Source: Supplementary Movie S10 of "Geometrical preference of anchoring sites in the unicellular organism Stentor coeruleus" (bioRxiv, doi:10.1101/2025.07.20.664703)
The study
The authors place single S. coeruleus cells in shallow, quasi-2D agarose chambers with walls and corners of different shapes, film them swimming and anchoring, and ask how the surrounding geometry relates to their behaviour.

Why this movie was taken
It is one of two examples showing a cell at a 30-degree corner of a structured chamber. The cell is in the free, steady swimming state at the start. No drug treatment or genetic change is mentioned, and there is no fluorescent marker: this is brightfield imaging under dim red light, used to avoid light responses. There is one panel and the cell appears dark on grey. The paper says the anterior end carries the membranellar band of cilia and the posterior end the holdfast. Chambers were generally recorded at 4 frames per second; the movie plays at 2× speed. No clock is printed, and the real time between the file's 49 frames is not stated. White scale bar 0.5 mm.

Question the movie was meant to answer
What do the cell's shape, orientation and path do when it meets the corner?

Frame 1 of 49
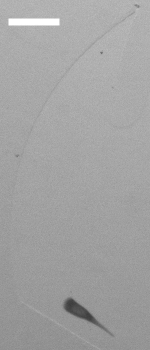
Stentor coeruleus is a single giant ciliate, here roughly 0.6 mm long. Rows of body cilia drive it through the water. At its broad anterior end, the membranellar band beats to create feeding currents and also contributes to swimming, and its narrow posterior ends in the holdfast, which can grip a surface. In other work, cortical microtubule bundles support its extended shape, while calcium-triggered contractile fibres (myonemes) can shorten it within milliseconds. Swimming stentors can also reverse or reorient their ciliary beat when they meet an obstacle. The experiment asks how the cell combines these abilities when the walls close in: whether it turns, changes shape, backs out or settles in a 30-degree corner, probably the point at the far end of the curved wall.

The cell now appears to be in its free-swimming form, still far from that corner. It is neither balled up by contraction nor opened into the trumpet of a feeding, anchored cell; its body is a smooth teardrop drawn out into a thin tail. Its long axis lies nearly parallel to the nearby straight wall, perhaps because the wall has guided it, though one frame cannot show that. The holdfast end touches no visible wall. Swimming anterior-first would carry it toward the curved wall.

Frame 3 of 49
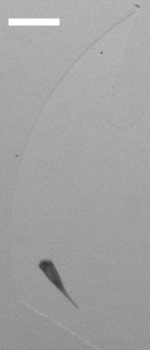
The cell is swimming forward, anterior first, along a smoothly curving path, which confirms the free-swimming state. The membranellar end leads and the thin holdfast end trails. The cell advances about 0.45 mm, close to one body length, over two frame steps; at 4 frames per second and with no frames dropped, that would be roughly 0.9 mm/s. Its heading swings by about 15-20 degrees over the two steps, with no pause, backing up or shortening. That argues against an avoidance reaction or contraction, and suggests a slight imbalance in ciliary thrust around the body, probably part of the spiral swimming known in Stentor but flattened here by the shallow chamber.

The cell is now angled away from the straight wall and drawing clear of it, so sustained guidance by that wall looks less likely, although hydrodynamic deflection remains possible. The leading end looks blunter, probably because the cell is rolling and presenting its membranellar band differently. It has not yet met the curved wall.

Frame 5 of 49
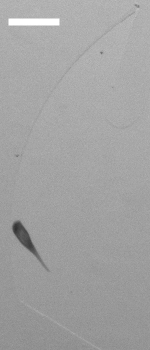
The cell keeps swimming anterior first and has now brought its membranellar end up to, or very close to, the faint lower part of the curved wall. It meets the wall at a slant of roughly 30 degrees, though contact itself cannot be confirmed. It covers about 0.45-0.5 mm over the two frame steps, in nearly equal advances, so its cilia are sustaining forward thrust with little sign of slowing.

The earlier turn has almost stopped: the body axis rotates only a few degrees. A constant thrust imbalance would have kept it turning, so the bias probably changes as the cell rolls, as in a flattened spiral. The broad, fuzzy-edged anterior becomes narrower and more rounded while body length stays near 0.6 mm. This fits the roll showing the membranellar band from another side, rather than myoneme contraction, although slight reshaping is possible. No reversal or holdfast attachment is visible; the tail still trails freely.

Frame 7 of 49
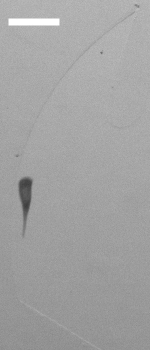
The cell meets the curved wall by redirecting its forward swimming along it, without stopping or backing off. Its body axis swings about 35 degrees, from slanting into the wall to lying nearly parallel with the faint local wall line. Most of that turn comes in the first step, while the anterior still advances about 0.22 mm per step. Ciliary thrust is therefore sustained, with no sign of an avoidance reversal.

The turn revives just as the wall comes close, so steric contact or hydrodynamic deflection probably helps rotate the elongated body. The cell turned the same way earlier in open water, however, so its own spiral swimming may also contribute, and active ciliary steering cannot be excluded.

The membranellar end goes from rounded to lopsided to broad and flat-fronted while length holds at about 0.58 mm. That favours continued rolling, perhaps with slight anterior reshaping, over myoneme shortening. The holdfast end swings round and keeps travelling with the body, so it has not anchored.

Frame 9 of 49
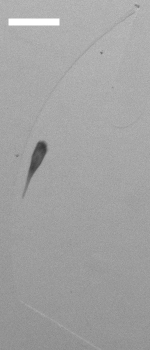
The cell keeps swimming anterior first and bends its path with the curved wall, with no pause, reversal or anchoring. Its body turns another 17 degrees or so, more in the second step than the first, and ends nearly parallel to the local wall. The membranellar end advances about 0.18 mm and then 0.22 mm, so ciliary thrust is largely maintained.

The turn strengthens even as a gap of roughly 0.1 mm opens between the anterior and the visible wall line. Continuous pushing by the wall on the membranellar end therefore looks unlikely. The spiral bias of its own swimming, which already turned it this way in open water, or flow between cilia and wall more probably carries the turn, though the faint edge makes distance uncertain.

The flat front becomes narrower and obliquely rounded while length holds near 0.6 mm, again fitting a roll better than myoneme contraction. The holdfast end trails freely, and the curve now leads the cell toward the corner.

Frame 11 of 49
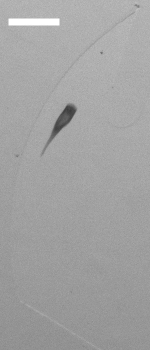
The cell ends its turn and swims straight toward the corner, still anterior first. Its body rotates another 12 degrees or so in the first step and hardly at all in the second. The membranellar end advances a steady 0.23-0.25 mm per step, so the cilia keep propelling the cell while the turning torque fades.

The gap between the cell's anterior and the curved wall grows from about 0.1 to nearly 0.2 mm, even though the body stays roughly parallel to the wall. It is therefore not hugging or pushing along the wall. Loss of the turn with distance fits a weakening hydrodynamic influence, but it also fits the turning bias changing as the cell rolls; these frames cannot separate the two.

The anterior broadens obliquely, then narrows and squares off at a constant body length near 0.58 mm, again favouring roll over contraction. The tail trails freely. The tip of the corner now lies about 1.1 mm almost directly ahead.

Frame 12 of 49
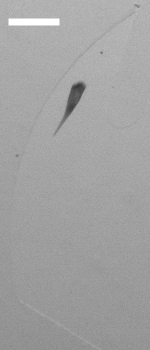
The cell keeps swimming anterior first at an undiminished pace, but it now veers back toward the curved wall. Both ends advance about 0.23 mm in this single step, so its cilia keep up thrust and the holdfast remains free. The body axis swings about 5 degrees, opposite to all the earlier turning, and the anterior's gap from the wall shrinks from nearly 0.2 to about 0.1 mm.

This small reversal in turning comes without contact or braking, which fits a side-to-side weave from flattened spiral swimming better than a fixed turning bias. Hydrodynamic attraction to the wall or active steering is still possible, and one step cannot settle it.

The membranellar end now looks broader and obliquely dark-edged, and the body's slight bend has flipped, as expected if an asymmetric cell is rolling; some active bending may add to it. Length stays near 0.57 mm, so the myonemes have not visibly shortened it. The cell now points at the wall short of the corner tip.

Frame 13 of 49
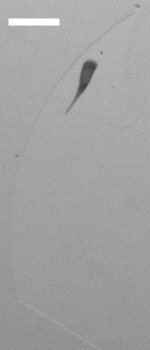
The cell swims almost straight toward the curved wall on the heading its last veer gave it, without starting an avoidance reaction. Both ends advance about 0.24 mm, nearly along the body axis, so the cilia keep up full forward thrust and the holdfast has not gripped. The axis rotates only a degree or two, too little to call a turn. The wall itself curves across the cell's path, closing the anterior's gap from about 0.11 to 0.06-0.07 mm at a slant near 15 degrees.

The previous reversal in turning did not build as the wall came closer. That weakens wall attraction as its cause, since hydrodynamic effects should strengthen nearby, and fits a brief phase of the spiral weave, though one step cannot exclude steering.

The membranellar end changes from oblique to smoothly domed, probably by further rolling. Length stays near 0.58 mm, arguing against myoneme shortening, and the slight bend persists, with the front half more steeply aimed at the wall than the tail.

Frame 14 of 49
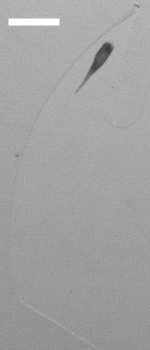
The cell turns away from the curved wall while still swimming forward at full pace, and it now points almost straight at the corner tip, about 0.4 mm (less than one body length) ahead. The membranellar end advances about 0.25 mm and the free holdfast end 0.23 mm. The axis swings about 8 degrees, back in the original turning direction, so the veer toward the wall was brief. The cell is now entering the wedge: the curved wall runs about 0.06 mm from one side of its front, and the faint straight wall that forms the other side of the corner is only about 0.1 mm from the opposite side.

The front half swings roughly 12-15 degrees and the tail only a few, straightening the earlier bend. Rolling of an asymmetric body, the next phase of the weave, could do this. Flow between the cilia and both walls could also deflect the front, as could slight active bending; no contact is visible.

The anterior looks narrower and obliquely cut, while length stays near 0.6 mm, so contraction is unlikely. The dark spot on the body is a stationary particle the cell passes without visible reaction, not an organelle.

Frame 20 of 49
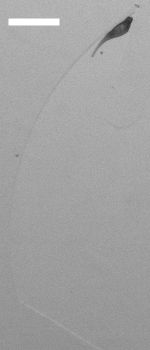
The cell drives into the corner and stalls there. Its anterior advances about 0.2 mm in the first step, then roughly 0.06, 0.03 and 0.03 mm, and barely moves afterwards. At this scale viscous drag halts a cell almost at once if thrust stops, so the drawn-out slowing suggests that cilia keep pushing against rising wall drag and contact, or that their beat winds down. No reversal is visible yet.

The body axis turns another 10 degrees or so, aligning the front with the curved wall. The front comes up against the curved wall on one side and the straight wall of the corner on the other, with no measurable gap at either. Its membranellar end narrows from about 0.14 to 0.10 mm, an oblique snout within about 0.07 mm of the tip, while the tail bends. This shape persists over the last three frames, unlike the earlier roll-related changes, so the soft cell is probably conforming to the wedge and rolling little. Length along the body falls from about 0.62 to 0.58 mm, so the cell is slightly shorter as well as bent, whether by compression or mild contraction; full myoneme contraction is not seen. The holdfast end stops with the body, which does not show attachment.

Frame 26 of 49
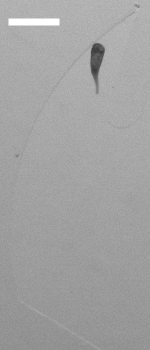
The cell now backs out of the corner, posterior first, so the stall was a pause before retreat. Both ends barely move at first, speed up to about 0.1 mm per step, then slow to about 0.04 mm, for a total of roughly 0.4 mm. Elastic recoil could start this, but sustained travel against viscous drag needs active thrust, so the cilia have probably reversed their beat. Calcium can reverse the membranelles in Stentor (PMC7017328) and triggers backward swimming in Paramecium (PMC8208649). Peak speed is less than half the forward speed.

The body axis swings about 45 degrees, opposite to most earlier turning. The front stays beside the curved wall while the free holdfast end swings across the wedge, from about 0.3 to 0.14 mm from the corner's straight wall. Asymmetric reversed thrust, tail bending and wall contact could all contribute. The membranellar end re-expands from a snout to a broad dome, supporting temporary deformation by the wedge. Length along the body falls from about 0.58 to 0.52 mm while the body is almost straight and a little wider, so bending does not explain it; mild shortening is likely, tilt is possible, and full myoneme contraction is not seen.

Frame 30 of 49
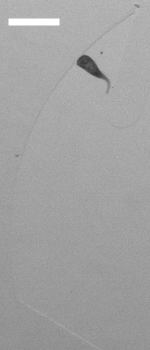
The cell has all but stopped backing out and now pivots between the two walls of the corner, turning its feeding end away from the tip. The front half swings about 60 degrees in the same sense as during the retreat, roughly 15 degrees per step. The membranellar end sweeps about 0.2 mm along the curved wall, touching it or nearly so, while the holdfast end shifts only 0.1 mm, slows, and comes within about 0.04 mm of the opposite, straight wall.

The space along the cell's axis is only about 0.5 mm, less than its free-swimming length, so it can swing across only by bending or shortening. The tail does curl, and its hook lies along the straight wall, which probably blocks the tip and folds the tail. The curl began before the tip was close, so drag or active bending probably contributes too; the drifting tip rules out firm anchoring.

Forward pushing against the curved wall alone would have turned the front toward the corner, so uneven ciliary beating, perhaps as reversal gives way to forward beating, or push from the opposite wall on the tail probably supplies the turn. End-to-end distance falls to about 0.46 mm, mainly through the curl; length along the body stays near 0.52 mm, a sixth below its swimming value, consistent with mild shortening.

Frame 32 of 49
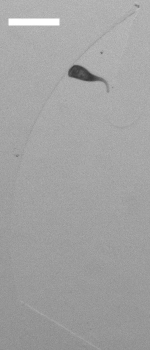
The cell keeps turning its feeding end away from the corner, and it has now passed square-on to the curved wall. Its body axis rotates about 20 degrees over two steps, a little slower than before but in the same sense. The membranellar end sweeps about 0.15 mm along the wall, so forward thrust would now tend to carry it away from the corner. Cilia probably drive this turn, and past the perpendicular the curved wall may begin to assist it.

The cell is braced across the wedge: its front is at the curved wall and its holdfast tip stays about 0.03 mm from the straight wall opposite, moving only about 0.015 mm. The tail keeps its hook, so the cell swings almost as one piece around that tip. The opposite wall is the simplest explanation for the still tip, acting as a stop; brief adhesion by the holdfast, or rotation and slow translation that cancel there, would look much the same. In channels narrower than the cell, Paramecium turns in a similar way: the posterior end stays fixed on one wall, the anterior slides along the other, and the body buckles (PMC4541324). End-to-end distance stays near 0.46 mm and length along the body near 0.51 mm, so no further shortening occurs.

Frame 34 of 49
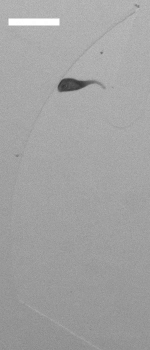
The cell begins to move away from the corner, combining continued turning with renewed forward travel along the curved wall. Its body axis rotates another 25-35 degrees, faster in the second step, and now slants well past square-on. The membranellar end slides roughly 0.2 mm, nearly parallel to the wall. Forward ciliary thrust probably drives this, with the wall blocking the part aimed into it and converting the rest into sliding and turning.

The holdfast tip scarcely moves at first, then follows the front by about 0.05 mm as the tail's hook opens, and its distance from the opposite, straight wall grows from about 0.03 to 0.07 mm. The tail therefore comes free as the rotating body no longer has to span the wedge, which fits a tip held up by the wall better than a glued one. Elastic recoil of the bent tail or drag on a trailing one could straighten it; active unbending is possible, and a brief, slipping grip cannot be ruled out. End-to-end distance grows slightly, to about 0.48 mm, mostly through this straightening.

The front face lies obliquely against the wall line, either conforming to the wall or presenting a slanted membranellar band after a slight roll.

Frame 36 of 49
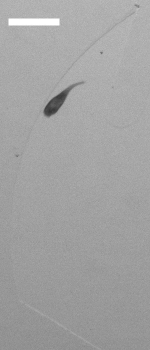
The cell has now converted its turn into forward escape, swimming anterior first along the curved wall and away from the corner. Its body axis rotates about 35-40 degrees, nearly evenly over two steps, and ends within about 10-15 degrees of the local wall. The membranellar end advances about 0.13 and then 0.17 mm, up from roughly 0.1 mm per step before. As the body aligns, less ciliary thrust is spent pushing into the wall, which alone could raise the speed; recovery of forward beating after reversal may add to it. The pace is still below the earlier 0.23 mm per step.

The holdfast tip, almost still before, now moves about 0.08 and then 0.14 mm and draws nearly 0.3 mm clear of the opposite wall, so whatever held it up no longer does. The tail's hook opens into a gentle bend, as elastic recoil or drag on a trailing tail would produce. Length along the body rises from about 0.53 to 0.55 mm, so the cell is lengthening again as well as straightening. The oblique front becomes narrower, suggesting that rolling has resumed, although release from wall contact could also reshape it.

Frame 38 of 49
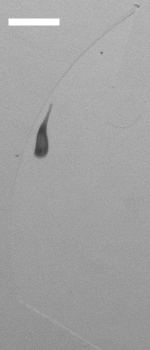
The cell has regained nearly its full forward speed and is leaving the corner, so the retreat was a temporary interruption of its swimming state. Its membranellar end advances about 0.2 and then 0.23 mm per step, close to the pre-corner pace, and the free holdfast end nearly matches it. The cilia have therefore probably recovered normal forward beating, helped by less obstruction from the wall.

The body axis rotates another 35 degrees or so in the same sense, but a little more slowly in the second step. The front passes parallel to the curved wall and now points slightly away from it, with the anterior gap widening to roughly 0.1 mm. Direct pushing on the front cannot sustain this late turn; uneven ciliary thrust or flow near the wall is more likely.

The membranellar end changes from obliquely cut to broad and rounded, fitting renewed rolling. The tail straightens further behind the cell, and length along the body rises to about 0.58 mm, still a little short of its approach length of 0.62 mm, so the mild shortening has mostly but not wholly reversed, unless the cell is tilted.

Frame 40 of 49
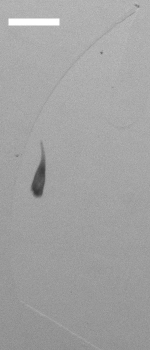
The cell keeps swimming anterior first away from the corner, and the long turn that carried it out has now ended. The membranellar end advances about 0.2 mm in each step and the free holdfast end nearly matches it, so ciliary thrust is steady, though slightly below the 0.23-0.25 mm of the approach.

The body axis rotates another 10 degrees or so in the old sense, then stops. In the second step the front half swings back toward the wall by several degrees while the gap stays near 0.15-0.2 mm. This resembles the weave before the corner, so spiral swimming has probably resumed, although wall flow or steering remains possible.

The membranellar end squares off, then becomes oblique with a fuzzy lobe facing the wall, and the body's bend flips, both expected of a rolling, asymmetric cell. The tail is now nearly straight, yet length along the body holds near 0.58 mm, about 6 percent below the approach. The earlier loss of length was therefore partly real shortening or tilt, not only bending, and a little of it persists.

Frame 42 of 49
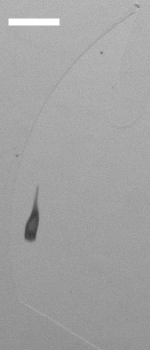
The cell keeps swimming anterior first away from the corner, weaving toward the curved wall and then levelling out beside it. Its membranellar end advances about 0.21 and then 0.23 mm per step, with the free holdfast end keeping pace. Ciliary thrust is therefore steady and almost back to its approach level.

The front half tilts about 8 degrees further toward the wall, then swings back by about 10 degrees. The anterior gap shrinks to roughly 0.1 mm and then holds, without visible contact or braking. Turning both ways within two steps, at constant speed, supports resumed spiral swimming flattened by the chamber. The wall is close enough, and faint enough, that flow-mediated deflection could also cause the second swing.

The membranellar end goes from oblique to broadly domed to squared off, while the bend sharpens and then relaxes. Rolling of an asymmetric body explains both, perhaps with some active bending. End-to-end length stays near 0.55 mm, giving no sign of myoneme contraction. The straight wall now lies about one body length ahead.

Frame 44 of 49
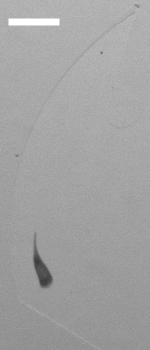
The cell swims on at its full pre-corner pace while turning away from the curved wall, before it has reached the straight wall ahead. Its membranellar end advances about 0.24 mm in each step and the free holdfast end nearly matches it, so forward ciliary thrust is sustained without an avoidance reversal.

The body axis rotates about 9 degrees per step, the same sense as the exit turn. This continues the swing back from the previous interval as the gap to the curved wall widens to roughly 0.2 mm, so wall contact is not driving it. A longer phase of the spiral weave is likely, though flow along the two converging walls or active steering could add to it.

The front half swings about 30 degrees, more than the tail, reversing the body's bend, while the squared anterior becomes oblique and then broadly rounded. Rolling, perhaps with active bending, fits both. Length stays near 0.56 mm, arguing against myoneme contraction. The straight wall is now about 0.25 mm away, approached at a slant of roughly 45 degrees.

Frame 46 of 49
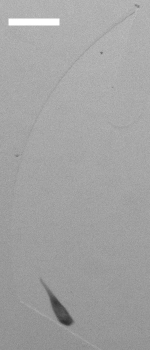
The cell meets the straight wall as it met the curved one, turning toward parallel with it while still swimming forward, with no avoidance reversal. In the first step both ends advance about 0.25 mm; the front half holds its heading and only the trailing tail swings into line, taking out much of the bend. In the second step the membranellar end comes up to the wall line, within about 0.02 mm or touching, and the whole body rotates about 15 degrees in the same sense as before, cutting the slant to roughly 25 degrees.

The turn had nearly paused at the front and quickened only at the wall, while the advance fell to about 0.2 mm. Contact or near-wall flow therefore probably supplies much of this rotation, and part of the ciliary thrust is blocked; spiral swimming or steering may still add to it.

The front rounds obliquely on its wall-facing side, through rolling or slight deformation. Length near 0.57 mm shows no myoneme contraction, and the holdfast end remains free.

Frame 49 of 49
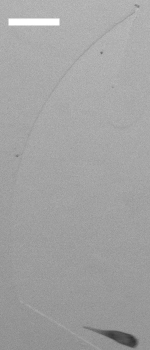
The cell turns from the straight wall and swims back into open chamber, anterior first, without reversing or gripping. Its axis rotates about 19 degrees, then roughly 10 in each later step, passing parallel to the wall and ending about 15 degrees away from it. The turn is fastest while the membranellar end lies within about 0.02 mm of the wall, so near-wall flow or contact probably helps. It continues as that gap opens to nearly 0.2 mm, pointing to a spiral bias or uneven ciliary beating too.

Both ends advance about 0.22-0.24 mm per step, so thrust recovers. The body's bend flips while length stays near 0.57 mm, favouring roll over myoneme contraction.

Across the movie, the cell turned at gently slanted walls without braking, but the narrow corner stalled it and squeezed its front. It then backed off, pivoted with its front at one wall and its tail tip at the other, and resumed swimming. No anchoring was visible, so here the corner only interrupted free swimming.

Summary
Stentor swims by beating body cilia and its anterior membranellar band; myonemes can shorten it, and its holdfast can anchor it. No clock is shown: at 4 frames per second, the rate of a companion movie that has a clock, this one lasts about 12 s.

In frames 1-14 (0-3 s) the cell swam anterior first at roughly 0.9 mm/s, bending its path along the curved wall. Its body bend alternated about every six frames, as rolling, spiral swimming would produce. In frames 14-20 (about 3-5 s) it drove into the corner between the curved wall and a faint straight wall and stalled, its front squeezed and its tail bent. By frame 26 (about 6 s) it had backed out roughly 0.4 mm, probably by ciliary reversal. In frames 26-34 (about 6-8 s) it pivoted across the wedge, front at the curved wall and holdfast tip almost still beside the straight one. It then swam off, nearing its approach speed by frame 38 and matching it by frame 44. In frames 44-49 (about 11-12 s) it turned from another straight wall into open chamber. I saw no full contraction or anchoring.

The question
This movie answers partly. For shape, the membranellar end narrowed from about 0.14 to 0.10 mm near the corner tip (frame 20) and re-expanded during retreat (frame 26). Length along the body fell from about 0.62 to 0.52 mm and recovered to 0.58 mm, so the cell shortened mildly, or tilted, besides hooking its tail. In the companion movie of a cell in this corner, true contraction took length from about 0.58 to 0.25 mm. For orientation, the front aligned with the curved wall on entry, then the body axis rotated about 210 degrees by frame 38. For path, it went in, stalled, backed out, pivoted and left along the same wall (frames 14-44). That sequence is clear. The cause is not: cilia and contact forces are unresolved, and this is one visit by one cell.

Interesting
1. The cell turned round in a space narrower than itself. During the pivot (frames 29-33) the wedge was about 0.5 mm across along its axis, and the tip stayed within about 0.04 mm of the straight wall. The wall probably held up the tail and let the front swing, as when Paramecium buckles in narrow channels (PMC4541324); brief holdfast adhesion would look similar. Confidence is good for the two-wall bracing, low for adhesion. Test with wedges of different widths, non-adhesive walls and high-speed imaging of the tip.

2. Retreat followed a stall of several frames, whereas slanted wall encounters caused none. In Paramecium, most wall contacts only deflect the cell, and delayed reversals fit a mechanical signal that builds up during contact (PMC10206458). Prolonged squeezing of the front may act likewise here. Confidence is moderate for reversal, low for the trigger. Vary corner angle, film cilia with tracer beads, and lower external calcium.

3. Turning sense switched at the corner. Before it, and at the last wall, the cell turned away from the side its wall lay on, so geometry alone may explain those turns. The pivot is the exception, since the front swung through the curved wall's direction. The switch is clear; a lasting change in ciliary bias is not shown. Track many cells in open chambers before and after corner visits.

